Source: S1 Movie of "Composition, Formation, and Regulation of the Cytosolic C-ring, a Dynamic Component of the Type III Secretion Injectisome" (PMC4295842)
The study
The authors put fluorescent tags on parts of the type III secretion injectisome, the bacterial "syringe", in live Yersinia enterocolitica lacking the main virulence effectors, and test how these parts are assembled and whether they exchange with other pools in the cell.

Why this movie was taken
It is one of three bleaching movies, each of a different injectisome part. Here YscC, the secretin ring protein of the outer membrane, carries mCherry (shown in grey) and is expressed from its native promoter. Cells were moved to secretion-permissive medium and imaged in widefield on an agarose pad. One fluorescent spot was bleached by a 20 ms focused laser pulse. Frames are walking averages of three 40 ms exposures, except the bleach frame. After bleaching, spacing is uneven: 10 frames each at 2, 4, 6, 10, 15 and 20 s, about 570 s in all. The few extra frames are probably pre-bleach and bleach. No clock or scale bar; camera scale is 50 nm per pixel, so the field is probably about 6.4 µm wide.

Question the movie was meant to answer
Does fluorescence at the bleached YscC-mCherry spot change over the minutes after bleaching, and if so, how much and how fast?

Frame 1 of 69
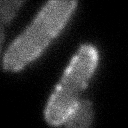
The Yersinia cells have built YscC secretin rings into their outer membrane, and the experiment asks whether those rings ever trade subunits once made. From other work, YscC crosses the inner membrane through the Sec pathway, and about a dozen or more copies form a highly stable ring with help from the lipoprotein YscW. YscD links this ring to the inner-membrane ring of YscJ; the export apparatus, cytosolic components and needle complete a channel for effectors. Bleaching one YscC-mCherry cluster leaves its proteins in place but dark, so recovery would require unbleached YscC to arrive, by subunit exchange, new assembly or movement of whole injectisomes. mCherry matures slowly, so newly made protein should contribute little within ten minutes.

This is probably the pre-bleach state. The central cell carries discrete YscC foci along its envelope: a compact one on one flank, elongated patches nearer one pole, and a broad bright patch at that pole, probably several unresolved injectisomes. Its waist narrows near mid-length, so it may be preparing to divide. Weaker signal fills the cell outline, which could be unassembled YscC, out-of-focus rings, cleaved mCherry or autofluorescence. The larger neighbour is more uniform, with only faint edge enrichment, suggesting fewer in-focus clusters.

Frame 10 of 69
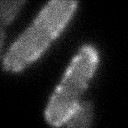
The YscC rings hold their places along the envelope. The compact flank cluster, the patches toward the far pole and the polar cap all keep their positions relative to the cell, as expected of rings embedded in the outer membrane, and from other work tied to the peptidoglycan-spanning injectisome. No cluster in the central cell clearly goes dark and stays dark, so there is no recovery to judge yet. With about nine frames beyond the sixty post-bleach ones, these are probably still largely baseline images, though a weak bleach of part of a patch cannot be excluded.

The foci soften and then sharpen again, while clusters on the larger neighbour's flank become more distinct. Because both cells change together, a small focal shift is more likely than assembly of new rings. It also supports the earlier suggestion that the neighbour's clusters were partly out of focus. This variation sets the limit for reading small intensity changes as subunit exchange.

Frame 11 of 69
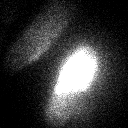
The laser is now driving the mCherry on YscC in one half of the central cell through intense excitation, which destroys chromophores while leaving the protein in place. The saturated glow is therefore emission during the bleach, not a burst of YscC production or ring assembly. It fills the half carrying the polar cap and flank patches, and tapers to the compact flank cluster, while the opposite half and the neighbour glow only weakly. Light spreads and the display clips, so the glow is larger than the zone of strong damage, and the targeted cluster cannot yet be named. Some unassembled YscC or nearby rings may be bleached too, shrinking the bright pool available for exchange.

This settles the earlier doubt: the first ten frames were baseline. Whichever envelope cluster is dark next is the target. Very fast return could reflect mCherry leaving a reversible dark state, so only slower recovery would point to YscC arriving.

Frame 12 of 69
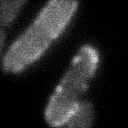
The laser has left one YscC cluster dark, and the measurement of exchange starts here. Before the bleach the flank facing the neighbour carried two bright patches between the compact cluster and the polar cap. The one nearer the waist has lost about two-thirds of its total signal and no longer rises above the envelope around it, so it is almost certainly the target. It was as bright as the clusters on either side. The short patch nearer the cap keeps about 80% of its signal and the compact cluster about 90%, and both still stand out as strongly from their surroundings, so strong damage was much narrower than the glow.

The weaker signal inside the cell falls too, by about a third beside the target, a quarter at the waist and a sixth in the far half, while the neighbour barely changes. Loss so far from the target could mean that part of this pool is mobile and passed through the beam, although stray laser light is an alternative. Freely diffusing protein would be expected to even out across a bacterium within about a second, so the remaining gradient suggests that another part is slow, such as membrane-bound or out-of-focus YscC. The waist itself was already dim before the bleach. The unhit clusters and the neighbour now serve as references.

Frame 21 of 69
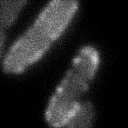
Over roughly the first 20 seconds after the bleach, no bright YscC visibly refills the darkened cluster. Its site stays flat between the compact cluster and the remaining short patch, and measured against those clusters it regains only about 5% of what it lost, within the noise. This argues against exchange within seconds, whole rings sliding in from the side, or a large rapid return of mCherry from a dark state. It does not exclude slower exchange: in other work the cytosolic injectisome component YscQ turns over with a half-time of about a minute (PMC12603124), so the informative period is still ahead.

The interior beside the target also stays about 30% dimmer than the interior of the far half, whereas before the bleach the two were nearly equal. A pool that mixed freely through the whole cell would have levelled this by now, so part of the interior signal is probably slow-moving or out-of-focus YscC. The waist is a poorer guide, because its interior was already about a third dimmer than the far half before the laser. The faint focus beside the waist softens and partly returns, and edge clusters in the neighbour vary similarly, so focus and noise explain this better than YscC gain or loss.

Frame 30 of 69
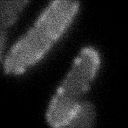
About a minute after the bleach, the darkened rings show no clear sign of taking up bright YscC. The target's site stays flat between the compact cluster and the short patch, and neither cluster spreads into it, so whole injectisomes are not visibly sliding in. If YscC exchanged like YscQ, with a half-time near one minute, the target should by now have regained about half of its recoverable signal. It has regained only about 6% of what it lost, no more than at 20 seconds. Because the target was as bright as its neighbours, half recovery would have made a visible focus, so exchange this fast with a large recoverable fraction is already unlikely.

The faint focus beside the waist becomes a little more compact, but the neighbour's edge clusters sharpen too, so focus explains this better than YscC arriving. The polar cap looks slightly dimmer, probably from repeated imaging rather than loss of subunits. Recovery should therefore be judged against these unbleached clusters. A stable secretin ring fits so far, but slower exchange remains possible.

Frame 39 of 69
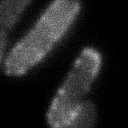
Nearly two minutes after the bleach, the darkened rings still seem to hold their original YscC. The target's site between the compact cluster and the short patch remains without a focus, and measured against the unbleached clusters it regains only about a tenth of what it lost. Exchange with YscQ's half-time of about a minute should by now have restored about 70% of the recoverable signal, so its absence argues more strongly than before against turnover on that scale. Slower or small exchange could still be hidden.

The faint focus beside the waist fades and spreads. Toward the far pole, a flank patch and a spot in the opposite patch stand out more, but the compact cluster, the short patch and some of the neighbour's edge clusters soften over the same period. A small change in focus or tilt explains this better than YscC moving between clusters. The interior beside the target stays clearly dimmer than the far half, so no fast-diffusing bright pool is visibly evening it out.

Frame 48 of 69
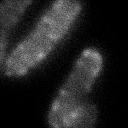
The darkened YscC rings still show no convincing uptake of bright subunits, now just over three minutes after the bleach. The target's total signal is no higher than it was at 20 seconds, and no focus appears at its site. Exchange as fast as YscQ's would by now have restored nearly 90% of the recoverable signal, so turnover on that scale looks unlikely, although slow or small exchange could still be hidden.

The test weakens during this interval because the unbleached clusters are less steady as references. The compact cluster fades toward the level of the envelope, the short patch almost disappears into it, and the opposite patch near the far pole blurs, while several clusters in the neighbour become more distinct. A change in focus or tilt, plus some bleaching from imaging, explains this better than rings coming apart. A ratio of target to these clusters would now rise without any YscC arriving. The faint focus beside the waist weakens, then returns as a diffuse streak along its flank, which is within the same variation.

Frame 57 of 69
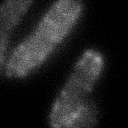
The bleached YscC rings still look as if they keep the subunits they were built from, but this interval is a weak test. Just over five minutes after the bleach, the target's site has no focus and its total signal is slightly lower than three minutes after the bleach. Exchange with YscQ's half-time would by now be more than 95% complete. A five-minute half-time should have restored about half the recoverable signal, yet that might not show here: even the unbleached compact cluster and short patch now rise above the envelope by less than a third of what they did before the bleach. Both cells blur together, so focus is the likely cause. The streak on the opposite side of the waist nearly vanishes, then returns as a blur, with no steady trend.

In the polar cap, YscC signal gathers into a brighter spot on one shoulder while the other shoulder softens. A small tilt or focus change is the likelier cause, because the neighbour's edge focus fades, briefly returns and fades again, and the far half's flank patch also blurs. Movement of injectisomes within the polar cluster cannot be excluded, but it would not refill the bleached zone.

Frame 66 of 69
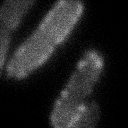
The bleached YscC rings still show no sign of trading their dark subunits for bright ones, now nearly eight minutes after the bleach. This is a stronger test than the last interval, because the compact cluster and the short patch return together as distinct foci within two frames while edges sharpen in both cells. That coordinated return fits refocusing rather than new YscC, and supports the earlier view that these clusters had blurred rather than come apart.

Even with the sharper view, the target's site stays flat between them. Corrected for the fading of the unbleached clusters, it has regained less than a tenth of what it lost, no more than in the first two minutes. A five-minute half-time should by now have restored about two-thirds of the recoverable signal, and the target was bright enough for that to show, so exchange that fast is unlikely for most of the ring's YscC. A spot in the far half gradually stands out, probably through focus or tilt, but it lies outside the bleached zone.

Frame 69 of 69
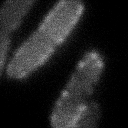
The YscC rings end the movie, nearly nine minutes after the bleach, apparently still made of the subunits they began with. The target's site has no focus, although the compact cluster and short patch beside it are clear, and it has regained only about a tenth of what it lost, the same as minutes earlier. A five-minute half-time should by now have restored about 70% of the recoverable signal, so exchange that fast is unlikely for most of this cluster. Slower turnover, or exchange of a small fraction, remains possible. The two surviving clusters are still 1.7 µm apart, as just after the bleach, so the rings have not drifted along the envelope either.

The polar cap resolves into two foci, while the neighbour's focus at its constriction also sharpens. Shared refocusing explains this better than new YscC arriving, and it supports the early idea that the cap holds several injectisomes.

A fixed secretin ring would probably keep the export channel anchored and sealed in the outer membrane while other parts exchange. In other work that includes not only cytosolic YscQ but also the inner-membrane ring protein SctD (YscD), with a half-time of about three minutes, whereas the secretin is described as stable (PMC12603124). One cluster in one cell needs repeats.

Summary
Yersinia builds its injectisomes around a YscC secretin ring in the outer membrane, which, from other work, joins the inner-membrane rings through YscD. For the first ten frames, the central cell holds YscC clusters in fixed places: a polar cap, two patches on the flank nearest the neighbour, a compact cluster at the waist and a long patch in the far half. The laser hits in frame 11. By frame 12 the flank patch nearer the waist has lost about two-thirds of its signal and all its contrast, so it is the target; the one nearer the cap survives. The diffuse signal inside the whole cell also drops, most near the target. The site stays dim at about 20 s, 1 min, 5 min and almost 9 min. Surviving clusters blur until frame 57 and resharpen by frame 59, as do edges in the neighbour, so focus is the likely cause, and they dim overall, probably through imaging. The compact cluster and the patch nearer the cap stay 1.7 µm apart throughout, so their YscC rings remain anchored, as expected for parts holding the export channel in place.

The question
No clear recovery is seen. Corrected for imaging loss, the target regains only about 5 to 10% of what it lost, reached within the first two minutes and not rising afterwards (frames 12, 21, 39 and 69), and no focus reappears. By the end, a one-minute half-time would have restored nearly all the recoverable signal, and a five-minute one about 70%. In this paper's YscQ movie, measured the same way, the bleached spot regained about half its loss within five minutes, so such a return would have been detectable. The movie therefore argues clearly against substantial YscC exchange within minutes in this cluster, in line with later descriptions of the secretin as stable (PMC12603124). It gives no rate for slower or small exchange. Between about frames 40 and 58 defocus makes the test weak, and one cluster in one cell needs repeats.

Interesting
The diffuse signal drops by about a third beside the target, a quarter at the waist and a sixth in the far half (frames 10 and 12), while the compact cluster keeps its contrast. Part of this pool may be mobile and have crossed the beam, though stray light is possible. The near-to-far difference persists for minutes, so another part is probably slow or out-of-focus YscC. The loss tapers smoothly with no step at the waist, which gives no support to a closed septum. Bleaching free mCherry in cells with and without constrictions would test this.

YscC foci lie beside the central cell's waist and at the neighbour's constriction (frames 30 and 69). Injectisomes might be inserted or retained near division sites, but two cells may show this by chance. Mapping foci against FtsZ and new peptidoglycan would tell.

The neighbour has more uniform signal and weaker clusters than the central cell. Cells may differ in assembly progress or in free YscC; focus is a serious alternative, so confidence is low. Z-stacks through induction, with a YscD or needle marker, could separate these.

